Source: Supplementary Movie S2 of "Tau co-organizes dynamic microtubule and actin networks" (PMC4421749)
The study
The authors mix purified proteins in a cell-free system and film microtubules and actin filaments assembling at the same time, to test whether and how tau affects the organisation of the two polymers.

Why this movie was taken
It shows the conditions without tau. Left panel: tubulin and actin alone. Right panel (labelled + Fascin): the same with 1 µM human fascin, an actin-binding protein used for comparison. Both start from 20 µM bovine brain tubulin (green, 30% ATTO-488 labelled) and 0.4 µM rabbit muscle actin (red, 30% Alexa-568 labelled), with profilin and 0.2% methylcellulose, at 32 °C. There are no cells. Imaging is dual-colour TIRF, which shows only what lies close to the glass. The printed clock (min:s, from start of acquisition) runs from 00:00 to 42:30; 256 frames, so about 10 s apart (acquired at one per 5 s according to the methods). Scale bar 10 µm.

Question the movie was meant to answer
How do microtubules and actin filaments assemble and arrange themselves relative to each other without tau, and does fascin make any difference?

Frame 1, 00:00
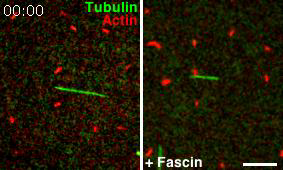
Two purified polymers are growing side by side here with no cell to organise them. Tubulin dimers add to microtubule ends, and GTP hydrolysis in the lattice normally makes those ends switch between slow growth and rapid shrinkage. Actin monomers, many probably bound to profilin, which suppresses spontaneous nucleation and pointed-end addition, elongate filaments mainly at the barbed end. Microtubules are stiff tubes, whereas actin filaments bend readily over several micrometres. Methylcellulose crowds the filaments and holds them near the glass, where TIRF can see them. Without tau or fascin, nothing added is known as a microtubule–actin linker, so that sample is the baseline for chance encounters. Fascin, known to crosslink actin into tight parallel bundles, tests whether bundling changes actin's arrangement relative to microtubules. It may not be a pure actin reagent, though: purified fascin has been reported to bind microtubules directly (PMC4696496).

Assembly has already begun at clock zero. Each panel holds one prominent straight microtubule, about 15 µm long without fascin and 8 µm with it, while actin is still scattered as separate short filaments, mostly 1–3 µm and in varied orientations. One longer, curved actin filament in the fascin sample already shows the polymer's flexibility. Another actin filament touches the microtubule there at a steep angle, but a single contact could be chance. Neither actin bundles nor co-alignment is evident yet.

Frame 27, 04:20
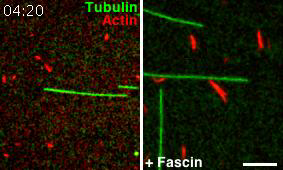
Net tubulin addition dominates in both samples, and no microtubule visibly shrinks in this interval. Without fascin, the microtubule lengthens at both ends, from about 15 to 24 µm, at roughly 1.4 and 0.7 µm/min; the faster end is probably the plus end. With fascin, the original microtubule exceeds 30 µm, gaining about 4 µm/min at its faster end and 2 at the other, and a neighbour's tip advances at about 3.7 µm/min. Both kinds of end therefore grow two to three times faster there. With one field each, fascin, active tubulin concentration or temperature could explain the difference.

Actin now differs between the samples. Without fascin it remains short and scattered, with pieces changing place between frames, so they are probably mobile and weakly held. One crosses the microtubule briefly and is gone by 04:20. With fascin, actin forms fewer, longer, thicker structures, probably early bundles built by filament growth and crosslinking. One reaches about 8 µm and keeps touching the microtubule from about 01:10. It first curves partly along the microtubule, then straightens to a steep angle, as if stiffening. Persistent contact therefore hasn't produced alignment here, though a smaller curved piece lies beneath the same microtubule.

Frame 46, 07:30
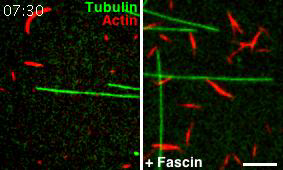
Microtubules keep growing, and growth carries one across another. In the fascin sample, a tip adds about 11 µm, crossing a neighbouring microtubule almost at right angles between about 05:20 and 06:00 without stopping or turning along it. It probably passes above or below. A new microtubule also appears by 06:00, and still none visibly shrinks.

With fascin, more actin bundles appear, many tapered and fairly straight. One V-shaped pair gains arms to form a small branched cluster, probably by partial crosslinking where bundles meet at angles. The bundle touching the microtubule lengthens to about 10 µm and pivots from roughly 55° to 35°, then holds that angle, so it is tethered or trapped but not aligned. Another bundle crosses a microtubule nearly perpendicularly.

Without fascin, actin touches a microtubule end at 06:30 and is gone by 07:00. A smoothly curved actin structure of about 10 µm is now present, possibly filaments gathered by methylcellulose crowding. The abruptly darker background is probably display scaling, not monomer depletion.

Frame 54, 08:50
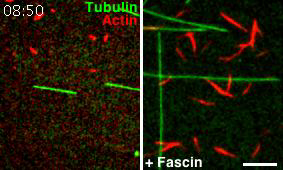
Without fascin, a microtubule undergoes the first visible catastrophe: one end switches from growth to rapid loss, probably after its stabilising GTP-tubulin cap disappeared. It loses at least 10 µm between 07:40 and 08:00, then retreats at roughly 18 µm/min before stopping at about 12 µm by 08:40. The remainder stays sharp and its opposite end advances slightly, arguing for depolymerisation rather than lift-off. A slight gain by 08:50 may be rescue. Its neighbour keeps growing, as expected if ends switch independently. Meanwhile, the curved actin structure frays at 08:00 and is whole again by 08:20; afterwards only a short stub stays near the glass in the same place. It is probably tethered and fluctuating in and out of the TIRF layer. Methylcellulose at this concentration is close to where actin starts to bundle without any crosslinker (PMC2443286).

With fascin, microtubules show no such collapse, but one event can't establish a fascin effect. The angled actin at one microtubule now lies along it for about 4 µm, from 08:00 onward. Alignment can therefore occur without tau, perhaps through chance contact and crowding. Elsewhere, the tethered bundle keeps its angle and gains a second arm by 08:20, while arms of the branched cluster draw together, probably by fascin zippering.

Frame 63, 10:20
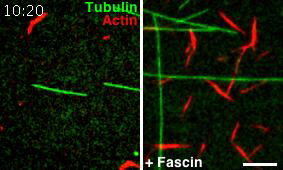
The collapsed microtubule has been rescued. Its shortened end adds steadily from 08:50, gaining about 3 µm by 10:20 (roughly 2 µm/min), probably having regained a GTP-tubulin cap. The opposite end barely advances, consistent with its being the minus end. Short actin pieces still come and go nearby, but the thick curved actin structure extends fully into view again by 09:40, in the place it has held since about 06:30, and a second one sits at the lower field edge. Methylcellulose crowding can therefore probably hold actin together for minutes without fascin.

With fascin, actin bundles join into a sparse, angular network. An arm of the branched cluster swings round and meets the tethered bundle's second arm by about 09:20, parts from it briefly at 09:30, then rejoins, spanning a microtubule at a steep angle. A forked bundle, still open at 10:00, is a single straight rod by 10:20, nearly perpendicular to the microtubule it crosses. The same fork had looked closed at 08:10–08:30 and reopened, so its arms probably meet reversibly rather than locking. That microtubule grows about 5 µm past another without turning. Bundling alone isn't making the two polymers align, although the earlier co-aligned stretch persists.

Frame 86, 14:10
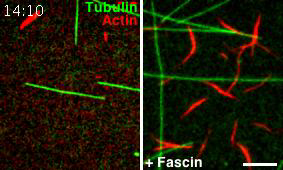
Net tubulin addition continues in both samples, with no visible shrinkage. Without fascin, the rescued microtubule regrows from about 16 to 24 µm, its formerly shortened end gaining roughly 1.5 µm/min against 0.5 at the other. Another microtubule appears at 10:40 already about 10 µm long in view, too fast for growth, so it probably settled into the TIRF layer; its end then advances at only about 0.7 µm/min. Short actin touches the regrowing microtubule and leaves. Of the two thick actin structures, one slips out of view at the field edge; the other persists with a changing, frayed end.

With fascin, one forked bundle has closed into a single curved rod by 12:50 and stays closed, supporting zippering. The rod that had closed by 10:20 is open again by 10:30, so its closures are not stable crosslinking; a microtubule growing at nearly 4 µm/min then slides across it at a shallow angle, overlapping it by 13:50. Another microtubule extending about 7 µm passes through the branched cluster without turning. A neighbouring bundle leans onto it, its end lying along the microtubule by 14:10: again local alignment, probably from contact and crowding.

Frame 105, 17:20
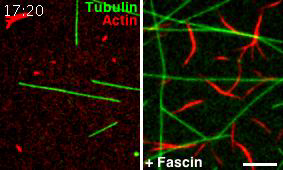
Microtubules mostly keep elongating and filling in, while fascin-bound actin holds a largely stable network around them. Without fascin, the rescued microtubule reaches about 30 µm, gaining roughly 1.4 µm/min at its faster end. The slow-growing microtubule that settled earlier loses about 1.6 µm within 10 s at 15:30–15:40 and then regrows, a brief catastrophe followed at once by rescue. Another about 5 µm long enters view by 15:10, probably settling into the TIRF layer, then grows to about 9 µm. Small actin pieces do not stay on these microtubules. The thick actin structure bends and its end forks, consistent with crowding rather than crosslinks holding it together.

With fascin, a new microtubule extends from beside another at about 5–6 µm/min until it meets a third at 17:10. A contact or branch-like origin can't be distinguished. A long diagonal microtubule appears over 16:30–16:50, too suddenly for growth. Microtubules continue through the branched actin cluster and diverge beyond it, so these bundles don't stop them. One actin arm stays aligned with them, and the rod end of the forked bundle bends to lie along the microtubule that grew over it. Other bundles keep crossing microtubules steeply: contact still gives only local alignment.

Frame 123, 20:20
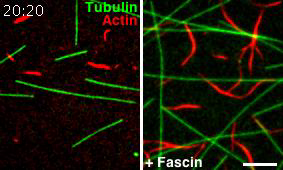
Tubulin addition still prevails, but catastrophes strike single ends without fascin. The slow-growing end that slipped back at 15:40 does so again, losing about 2.3 µm at 18:50–19:00. A newcomer, which enters view too suddenly for growth, then collapses: one end retreats about 14 µm between 19:10 and 20:10 (averaging some 15 µm/min) while the opposite end keeps its place, and loss has stopped by 20:20. An actin piece lying along it at 18:50 marks its shrinking end at 19:20, yet the end retreats past, so actin contact doesn't stop depolymerisation. The earlier-rescued microtubule keeps growing to about 35 µm. Another actin piece stays across a different microtubule from 18:20 throughout, pivoting on one spot, so contact without fascin can last minutes without alignment.

With fascin, the angled microtubule's tip stays where it met the third one and gains no length there, having grown at 5–6 µm/min just before, so the crossing probably obstructs it. Its other end emerges past the oblique microtubule by 17:40, showing that its branch-like origin was a crossing. Two actin bundles join into a continuous U, probably by fascin crosslinking, one end lying along a microtubule. Elsewhere, a newly visible microtubule and a bundle overlap for several micrometres by 20:20, while other crossings stay steep: alignment is still local.

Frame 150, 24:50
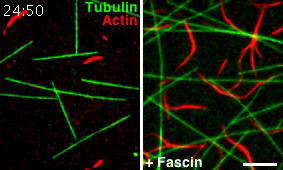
Without fascin, the earlier-rescued microtubule undergoes another catastrophe: by 24:50 one end has withdrawn at least 4 µm from the field edge while the other advances slightly, so subunit loss fits better than sliding. Rescue therefore gave only temporary protection. The microtubule that collapsed around 19:30 is itself rescued and regrows from both ends, and others grow at roughly 1.5 µm/min. A newcomer goes from about 5 to 14 µm in view between 22:40 and 23:20, too fast for growth, so it probably settled into the TIRF layer. It first looks like a branch from the long microtubule, but its end later emerges beyond it, showing a crossing. The actin piece pinned across one microtubule stays until about 23:50, over five minutes in all, never aligning. The thick actin structure also stays in view.

With fascin, the angled microtubule's tip, stalled at a crossing since 17:10, moves past it from about 22:50. Another microtubule grows in beneath the actin U and, from about 22:20, elongates beside its arm, nearly parallel for roughly 7 µm by 24:50: the longest co-alignment so far. Near the network's lower edge, two bundle arms merge into one curved bundle, probably by zippering. Another bundle abruptly shows a second arm running beside a microtubule, while a loose rod swings freely. Alignment remains local.

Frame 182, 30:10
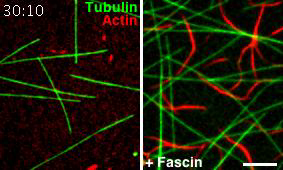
Without fascin, the microtubule that was shrinking at 24:50 is rescued a second time. Its end loses another 13 µm or so by 25:40 (averaging about 16 µm/min), reaches its shortest at 26:00, then regrows at roughly 1.6 µm/min while the opposite end stays steady or advances, consistent with a regained GTP-tubulin cap. Others elongate at about 1.3–1.8 µm/min at faster ends. One tip crosses its neighbour without turning. An oblique microtubule's lower end creeps back about 3–4 µm by 27:30, then partly recovers; that is slow for catastrophe, so sliding or lift-off may contribute. Actin beside a microtubule lies nearly along it at 26:40 but is gone by 27:30. The thick actin structure drops out of view after 27:40, having kept its place for about 20 minutes without any crosslinker.

With fascin, most bundles barely move, consistent with a crosslinked network. The microtubule growing beside the U's arm continues at roughly 3–4 µm/min, so that microtubule and bundle run together, nearly parallel, for about 12 µm by 26:40 and stay so. Another microtubule about 30 µm long appears by 29:20, probably settling into the TIRF layer. The bundle arm that ran beside a microtubule at 24:50 now crosses it obliquely, so that alignment was not held. Most crossings remain oblique or steep.

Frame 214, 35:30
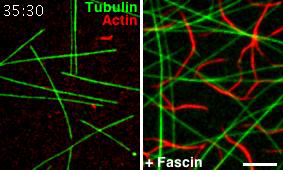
Tubulin addition still outpaces loss in both samples, with one brief catastrophe. Without fascin, an end of the lower-right microtubule loses about 2.2 µm within 10 s at 32:00–32:10 (some 13 µm/min) and then regrows slowly. Two neighbouring tips gain about 1.2–1.3 µm/min. A microtubule about 12 µm long in view appears by 31:00, too suddenly for growth, and runs parallel to another roughly 1.3 µm away. Its tip adds about 1.5 µm/min against 0.6 for its neighbour, so a plus end may be catching up with a minus end. No actin bridges them. Another newcomer first resembles a branch, but by 34:10 it extends across the long microtubule, exposing a crossing. The oblique microtubule bends and shifts repeatedly, supporting movement as part of its earlier retreat. Actin touches one growing tip at 32:00 and leaves; the tip keeps advancing.

With fascin, a separate actin rod joins the upper end of the U-shaped bundle by about 31:30 and stays joined as a hook, probably through filament extension and fascin crosslinking. Most other bundles hold position and still cross microtubules at varied angles, although the U's arm remains beside its microtubule. A stable actin network is not imposing general alignment.

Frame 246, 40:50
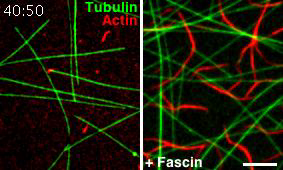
Without fascin, each microtubule end follows its own dynamics. In the parallel pair, one tip grows about 8 µm (1.5 µm/min) and overtakes its neighbour's, which gains 3 µm, supporting opposite polarity. The faster tip crosses successive microtubules without turning, and the pair spreads apart toward the field edge, so neither crossing nor proximity binds microtubules together. Lower down, a microtubule loses at least 10 µm from one end between 39:00 and 40:00 while its other end advances, fitting another catastrophe. Another microtubule extends into that region, so the apparent kink is probably two microtubules meeting. Actin lies along a microtubule at 37:20 and is gone by 38:10; another piece settles on a growing tip at 40:30 and is still there at 40:50. A nearby piece keeps reorienting, probably weakly tethered.

With fascin, most bundles hold position, though a hooked arm straightens and a thin link dims. A faint microtubule comes into view below one bundle by 37:50 and its tip descends at some 3 µm/min, crossing another bundle without turning after about 40:00. No microtubule end is seen to collapse in this crowded field. Steep actin–microtubule crossings persist, so general alignment remains absent.

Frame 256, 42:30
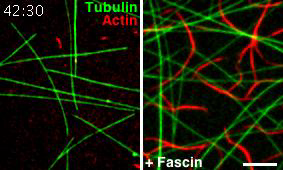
Without fascin, dynamic instability continues to the end, one microtubule end at a time. At upper left, a microtubule end undergoes catastrophe after 41:40, loses about 5.5 µm by 42:10 (peaking near 20 µm/min), then stops. In the parallel pair, the slower tip retreats about 2.5 µm between 41:20 and 41:40 and halts at a crossing, much like its short losses at 15:40 and 19:00, while its partner keeps adding about 1.5 µm/min. A tip now emerges past the apparent kink, confirming two crossing microtubules. The actin that reached one microtubule tip at 40:30 lies along it at 41:20 but is gone by 41:30; that end persists, so contact lasted under a minute.

With fascin, the bundles stay put. The arm that straightened curves again and the dim link is visible, so neither change was lasting. The descending microtubule's tip, now below the bundle, runs close beside another microtubule, brightening that stretch by 41:50 through overlap.

Without tau, both polymers assemble but mostly cross independently. Fascin gives actin lasting bundles, yet only local, occasional alignment with microtubules.

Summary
Tubulin adds to microtubule ends that switch independently between growth and shrinkage, while actin filaments elongate and need a crosslinker to form an extended, lasting network. Both polymers are present at 00:00. Without fascin, microtubules grow at roughly 1–2 µm/min at their faster ends. One end collapses at 07:40–08:00, is rescued by 08:50, collapses again from about 24:40 and regrows after 26:00, probably by losing and regaining its GTP-tubulin cap. Other ends shrink far at 19:10, 39:00 and 41:40, and some slip back only about 2 µm (15:40, 19:00, 32:10). Actin mostly remains short and mobile; one thicker gathering, probably held by crowding, keeps its place from 06:30 to 27:40.

With fascin, actin forms thicker structures by 04:20, a branched cluster by 07:30 and a largely fixed angular network by 17:20, probably through filament growth, crosslinking and zippering. Microtubules lengthen across it at about 3.5–5.5 µm/min at their faster ends or settle into the TIRF layer, so the field is crowded by 30:10. At 42:30 the bundles persist, crossing microtubules at many angles.

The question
Without tau, microtubules and actin assemble in the same space but arrange themselves largely independently. Actin alone usually touches microtubules briefly and leaves; one piece stays across a microtubule for over five minutes (18:20–23:50) without aligning. Fascin clearly changes actin, producing stable bundles, but most still cross microtubules at varied angles (08:50, 30:10, 42:30). Local co-alignment does occur: about 4 µm at 08:50, beside the branched cluster at 17:20, and along the U-shaped bundle for about 12 µm from 26:40. Counted within about 0.5 µm and 20°, only some 3–7% of the bundled actin length follows a microtubule, close to what mirrored images give (1–3%). In the paper's companion movie with tau, the same count gives about 70%. The movie answers the arrangement question clearly for these two fields, with one field each.

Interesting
First, microtubules grow two to three times faster with fascin, at faster and slower ends alike, and no end followed there collapses. Fascin has been reported to bind microtubules (PMC4696496), so it might act on them directly, or the samples may differ in active tubulin or temperature. The difference is clear, its cause is not. Replicate fields, and fascin without actin, would test this.

Second, several microtubules pass through the branched actin cluster along a shared path from 17:20 to 42:30. Elsewhere, a microtubule tip halts at another microtubule from 17:10 to 22:50 before moving on. Filaments may obstruct or channel one another mechanically in this thin crowded layer, or early microtubules may set the paths. Severing the cluster with a laser, or varying methylcellulose, would help separate these.

Third, fascin bundles keep bends and junctions for many minutes, as in the curved bundle at 17:20 and 42:30, although some arms reopen or straighten. Crosslinks may lock in shape while still remodelling, or the glass may pin the bundles. I am moderately sure of the persistence. Labelled-fascin photobleaching recovery and passivated-surface comparisons would test this.

